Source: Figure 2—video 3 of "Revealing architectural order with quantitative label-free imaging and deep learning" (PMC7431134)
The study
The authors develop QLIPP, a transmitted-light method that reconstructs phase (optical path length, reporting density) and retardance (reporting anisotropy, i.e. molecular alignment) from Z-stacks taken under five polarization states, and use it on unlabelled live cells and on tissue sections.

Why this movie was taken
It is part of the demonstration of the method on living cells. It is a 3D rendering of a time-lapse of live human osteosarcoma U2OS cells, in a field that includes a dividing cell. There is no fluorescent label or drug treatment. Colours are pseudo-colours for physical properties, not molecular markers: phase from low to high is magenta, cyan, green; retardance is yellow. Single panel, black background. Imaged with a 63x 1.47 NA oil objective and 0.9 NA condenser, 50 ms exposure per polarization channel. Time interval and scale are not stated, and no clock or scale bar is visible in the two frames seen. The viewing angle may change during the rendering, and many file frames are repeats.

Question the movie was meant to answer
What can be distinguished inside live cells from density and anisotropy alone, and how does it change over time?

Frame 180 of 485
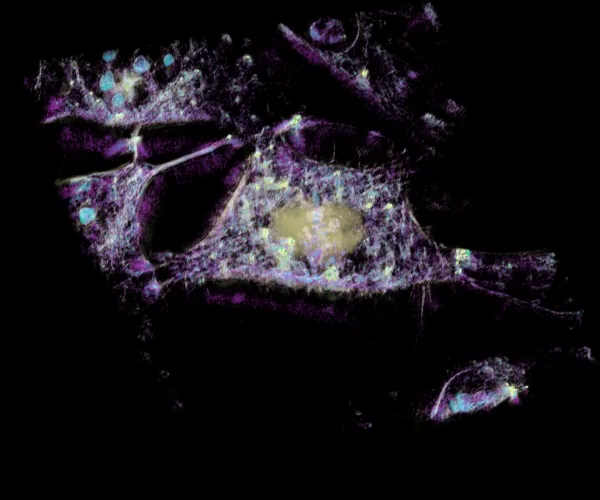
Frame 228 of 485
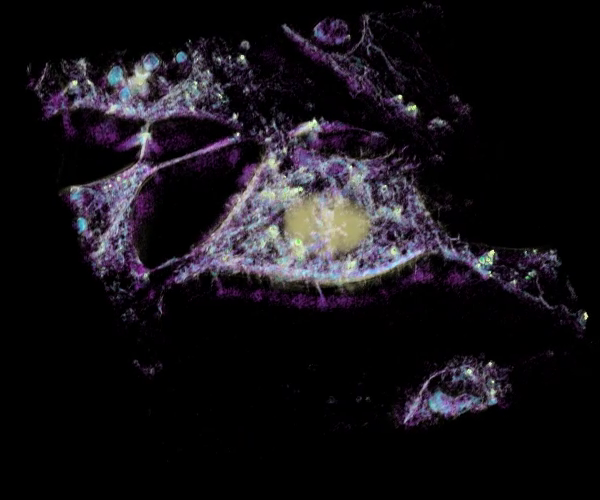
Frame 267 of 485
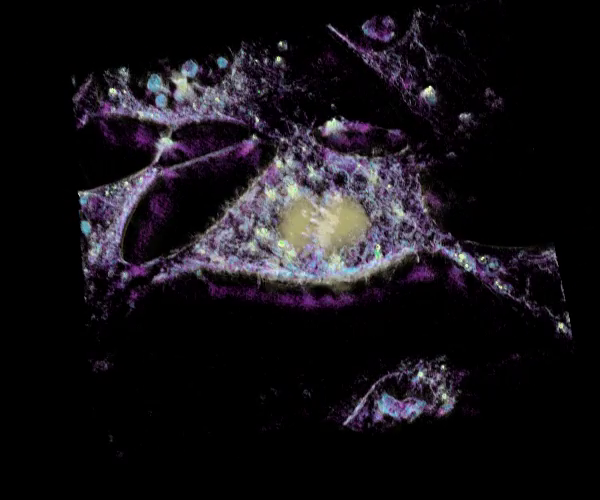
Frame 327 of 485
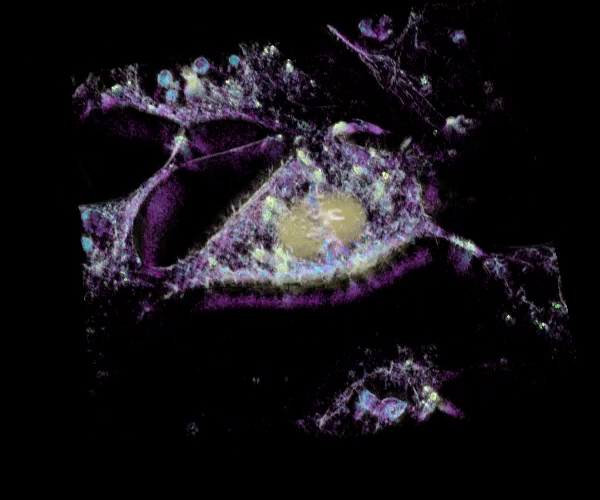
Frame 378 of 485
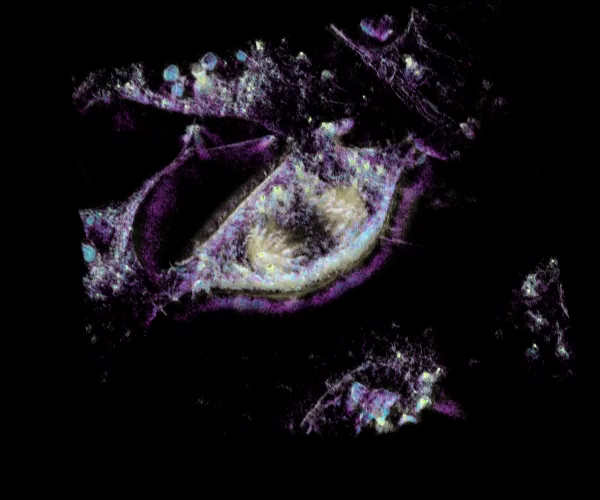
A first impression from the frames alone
Metaphase spindle turns about 30 degrees and then stops while the cell is losing its right-hand extension. Seen: the pole-to-pole axis tilts between frames 267 and 303 at constant length, then holds until anaphase, while the upper-right neighbour stays in place. Over the same period the right-hand extension narrows to a cord and the lower rim thickens, so the cell outline and its anchorage are changing as the spindle turns. Established: cortical LGN/NuMA/dynein pulling on astral microtubules orients spindles by shape, adhesion and chromosome position. Inference: the spindle may be re-reading a changing outline, with the loss of one adhesive corner moving the preferred axis. The single swing followed by a stop suggests a new equilibrium rather than random wandering. One cell cannot give the cause.

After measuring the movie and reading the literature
Metaphase spindle swings while cell outline slowly turns
In the one dividing human cell filmed, the chromosome-separating spindle swung about 40 degrees in under three minutes inside cytoplasm that did not turn with it, in the same direction that the cell's outline was already slowly turning; the cause is untested.

Cause could not be tested: this is one swing in one cell, with no cutting or depletion experiment and no second dividing cell. What follows is what was seen.

The movie shows a U2OS cell dividing while still spread and held at several corners. The first reader saw the metaphase spindle tilt by about 30 degrees and stop. Because the 3D view is turned during the movie, I used the paper's fixed-view time-lapse of the same cell, which has a clock.

The swing is real. From 15 to 19 min the spindle's slow axis lies near -20 degrees, toward the lower-right corner; by 21.5 min it is at +22. Poles read by eye turn 39 degrees at constant length. Chromosome texture turns 32 degrees in the same 2.5 minutes while the surrounding cytoplasm turns 0; known rotations were recovered as a control. So the spindle moved inside a still cell. Camera motion explains at most about 1.5 degrees.

The description needs correcting. The spindle first drifted slowly the other way, and after the swing its slow axis fell back to +9 before turning again near anaphase. It did not simply turn and stop.

The lower-right extension narrows throughout, collapses to a cord between 20.0 and 20.75 min and is gone at 26 min. The spindle was already moving by 19.5-19.75 and was half way at 20.0. Final loss of the cord is followed by only a small turn mixed with anaphase. Its loss is therefore unlikely to be the sole trigger.

The cell outline turned the same way over about ten minutes, by hand and in six of six automatic settings. In most settings the outline turned first and the spindle followed. Evidence against: with the smallest region the spindle leads at 20-21 min; spindle and outline moved oppositely before 18.5 min; and after 22 min the outline continued while the slow axis fell back, 7-23 degrees short at 24 min. I therefore no longer claim an overshoot that settles on the outline.

Guidance by shape or adhesion remains the best reading (55%), with spontaneous rotation a serious rival (35%). The paper does not report a spindle angle in the text and figures I opened, now including Figure 2-supplement 1. The nearest opened work shows that the axis set by uneven retraction predicts spindle orientation, and that bipolar spindles rotate through cortical LGN; another finds spindles directed toward retracting edges, opposite to here. This is a clear example of a known behaviour, not a new one.

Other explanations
1. Spontaneous metaphase rotation coinciding with rounding: 35%. For: n = 1; counter-drift before; swing starts before the sharpest narrowing; relaxation away from the outline axis afterwards. Against: far larger than any 2.5-min change clear of the swing (15 deg or less), and in the direction the outline turns.
2. Collapse of the lower-right extension as the specific trigger (first reader's version; sub-case of the best explanation): 15%. For: collapse at 20.0-20.75 falls inside the swing. Against: swing half done at 20.0; final loss of the cord at about 26 min is followed by only 8-10 deg, mixed with anaphase onset.
3. Whole-cell or cytoplasmic rotation: under 2%. Tested: annulus 0.0 deg while chromosomes turn 32 deg. Integer-pixel matching could miss very slow drift, not 3 deg per step.
4. Camera rotation: under 2%.
5. Out-of-plane tilt: about 3%. Projected pole distance constant within about 4%; the method reports in-plane anisotropy only.

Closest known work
Nearest opened: PMC12193269 (passages): in HeLa and 3T3, the prometaphase axis set by uneven edge retraction predicts spindle orientation better than the interphase axis. Same idea; differs in predicting final axis, not following a mid-metaphase swing.
PMC7521479 (passages): bipolar HeLa spindles rotate to the long axis through LGN-patterned cortex, 94 control trajectories; argues local adhesions do not guide monopolar spindles.
PMC4910015 (passages): spindle guided TOWARD retracting edges; here it swings away from the withdrawing corner, which is against a simple match.
PMC7614879 (passages): broken retraction fibres with Ras accompany misorientation and more spindle movement.
PMC6597755 (passages): cites laser surgery and micropatterning work on retraction fibres, which I did not read.
PMC11165716 (abstract only): stress anisotropy reorients division directly in metaphase in fly epithelium.
PMC3865054, PMC4601064: could not be opened.
Left as new: only a label-free, 15 s record of one such swing; possible delay is unproven.

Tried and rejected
Phase-texture outline cut by morphological opening: rejected, because the axis at 18.5 min ran from -11 to +9 deg with radius. Second-moment spindle angle: support only; droplets join the mask and it fails after 26.5 min. 'Single swing then stop': rejected. Extension loss as sole trigger: not supported by order of events. My earlier claim that the spindle overshoots and then settles on the body axis: withdrawn as a finding after the automatic outlines. First run of the tile tracking failed on a library error and was rerun with controls.

